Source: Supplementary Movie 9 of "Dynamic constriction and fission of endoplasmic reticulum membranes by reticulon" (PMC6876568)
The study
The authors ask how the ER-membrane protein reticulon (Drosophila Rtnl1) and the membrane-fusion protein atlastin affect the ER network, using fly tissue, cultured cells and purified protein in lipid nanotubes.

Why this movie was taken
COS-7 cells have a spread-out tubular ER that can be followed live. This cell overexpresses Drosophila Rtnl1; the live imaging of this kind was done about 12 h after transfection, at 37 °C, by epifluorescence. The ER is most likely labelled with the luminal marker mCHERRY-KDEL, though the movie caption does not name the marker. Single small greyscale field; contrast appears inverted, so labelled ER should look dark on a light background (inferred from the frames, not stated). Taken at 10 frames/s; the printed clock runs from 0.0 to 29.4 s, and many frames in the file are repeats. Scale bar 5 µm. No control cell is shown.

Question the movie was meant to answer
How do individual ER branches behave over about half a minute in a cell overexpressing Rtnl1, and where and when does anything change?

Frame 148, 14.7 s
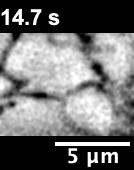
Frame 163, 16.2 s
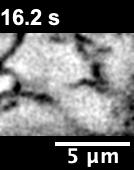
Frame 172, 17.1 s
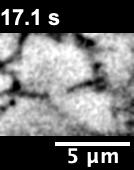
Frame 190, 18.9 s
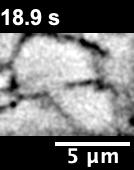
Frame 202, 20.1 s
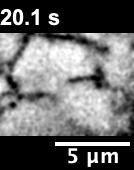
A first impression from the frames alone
One tubule parts beside a junction, keeps a free end for about 5 s, retracts in steps and is lost, merging two polygons. Seen: the join pales at 15.0-15.6 s. The free end holds until about 20.4 s, shortens by roughly 1.1 µm in about 1.2 s, stalls, steps again at 22.5-22.8 s and is gone by 25.5 s. No signal refills the gap, unlike every other well-resolved gap in the interior of the field. Established: a free ER tubule end is expected to retract under membrane tension, and a luminal marker cannot exclude an emptied membrane tether. Inference: this is the best scission event in the movie. The long wait before retraction suggests a residual tether, a cytoskeletal anchor or drag that gives way later, so parting and retraction may be two separate steps. The lasting result is a coarser network, as expected if severing outpaces refusion.

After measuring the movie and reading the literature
Broken ER tubule pauses before its end retracts
In one event in a cell overproducing reticulon, a thin ER tube loses its visible link beside a junction, the junction corner shifts away within about a second, and the other end stays out about 1.7 seconds (not the 5 seconds implied by the movie's clock) before pulling in; the paper already shows this event in its Figure 3.

One event of three examined shows the reported pause, and the paper already plots it. What could settle its cause (membrane marker, z-stack, control movie, microtubule label) is missing.

Seen: an arch of ER joins a three-way junction to the right side of a polygon. At clock 15.0-15.6 s the join loses its signal: a ridge of about 60 grey levels becomes indistinguishable from background, while a faint neighbouring branch is still detected. The arm persists, then retracts between about 20 and 25.5 s with one probable stall.

The clock misleads. Each image is shown three times, Movies 10 and 11 at the same stated rate have no repeats, and Fig. 3c times the same images at a third of the clock value. The hold is about 1.7 s, not 5 s. Movie and figure scale bars also disagree about two-fold, so speeds are approximate: about 2 um/s in the fast phase by the movie bar, half that by the figure bar.

One detail was missed. As the join pales, the junction corner moves about 15 pixels away from the lost branch, among the largest such moves in clock 0-27 s, with no drift of the field, the strut or the left junction. This suggests that load across the gap fell at parting, against a tight hidden tether. It is not decisive: the corner also wandered while attached, and the descending branch moved only to near an earlier position. The tip also seemed to lengthen while waiting, but this fails a test that allows for correlated frames (block p = 0.1).

The delay does not repeat. In Movie 10 the lower stub shortens almost at once, though another stub appears to stay out. In Movie 11 a pale neck lasts about 3 s and retraction follows promptly when its signal ends. That pattern favours a hidden neck as a real rival here: a luminal marker cannot exclude it, and I raised its probability to 33%.

So the two-step idea is partly supported, by one event, and its mechanism is untested. The paper uses this event as its example of scission; the Fig. 3d kymograph shows the gap opening and the arm lingering, and Fig. 3e reports slowed retraction. The text says 'snapping ... in opposite directions' and does not discuss the wait. Supplementary Fig. 2 gives only stills and statistics. What remains is a small point about unequal timing of the two sides, and a movie clock that runs three times slow.

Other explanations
1) Residual membrane neck without lumen marker (33%). For: the marker is luminal, Fig. 3d shows the neck thinning first, Movie 11 shows a pale neck for about 3 s then prompt retraction. Against: corner shift at parting, which suggests lost load but does not exclude a slack or lengthening neck.
2) Arch tilted out of focus (5%). For: no z-stack. Against: by eye the free end stays distinct, no field shift, the arm is later lost for good.
3) Ends touching but never fused (about 5%). For: weak joins at earlier times such as clock 12.3 s. Against: a ridge for 3 s before parting and a corner shift. Cannot separate scission from detachment of an adhered end.
4) Repeat-frame artefact: confirmed for the duration (three-fold), not for the event.
5) Arm held or pulled by a microtubule or motor: cannot tell; tip lengthening is only suggestive (block p = 0.1).

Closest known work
PMC6876568, the source paper (opened): the same event in Fig. 3c-d and slowed retraction in Fig. 3e. Left over: the wait is not discussed, and the timing of the two sides is not compared. PMC5021524 (opened, searched passages) is the nearest other paper: excess Rtn4a fragments the ER, perhaps by breakage of narrow tubules, free ends are unstable, mid-tubule fission is rare; no parting-to-retraction timing in those passages. PMC8355327 (opened, keyword search only): tubule dynamics; no relevant passage found. Not opened, abstracts only: PMC6742417 (reticulon and tubule nanodomains), PMC5517149 (RTN3 fragments tubules), PMC11494354 (ER as tension-driven network), PMC2668765 (reversible ER fission in neurons).

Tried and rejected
Least-cost path from corner to arm failed after parting, as it detoured round the polygon; discarded. The first corner tracker jumped in some frames and was replaced by a restricted one with drift references. Tip lengthening: rejected as a finding after a block permutation (p = 0.1). Noise autocorrelation and tubule width did not settle the scale bars. The Movie 11 null included real structure (95th percentile 108), so only its median (8) was used; the residual neck signal there is not separated from noise by that 95th percentile. Not tested: that every other gap in the field refills, and lasting coarsening beyond this arch.

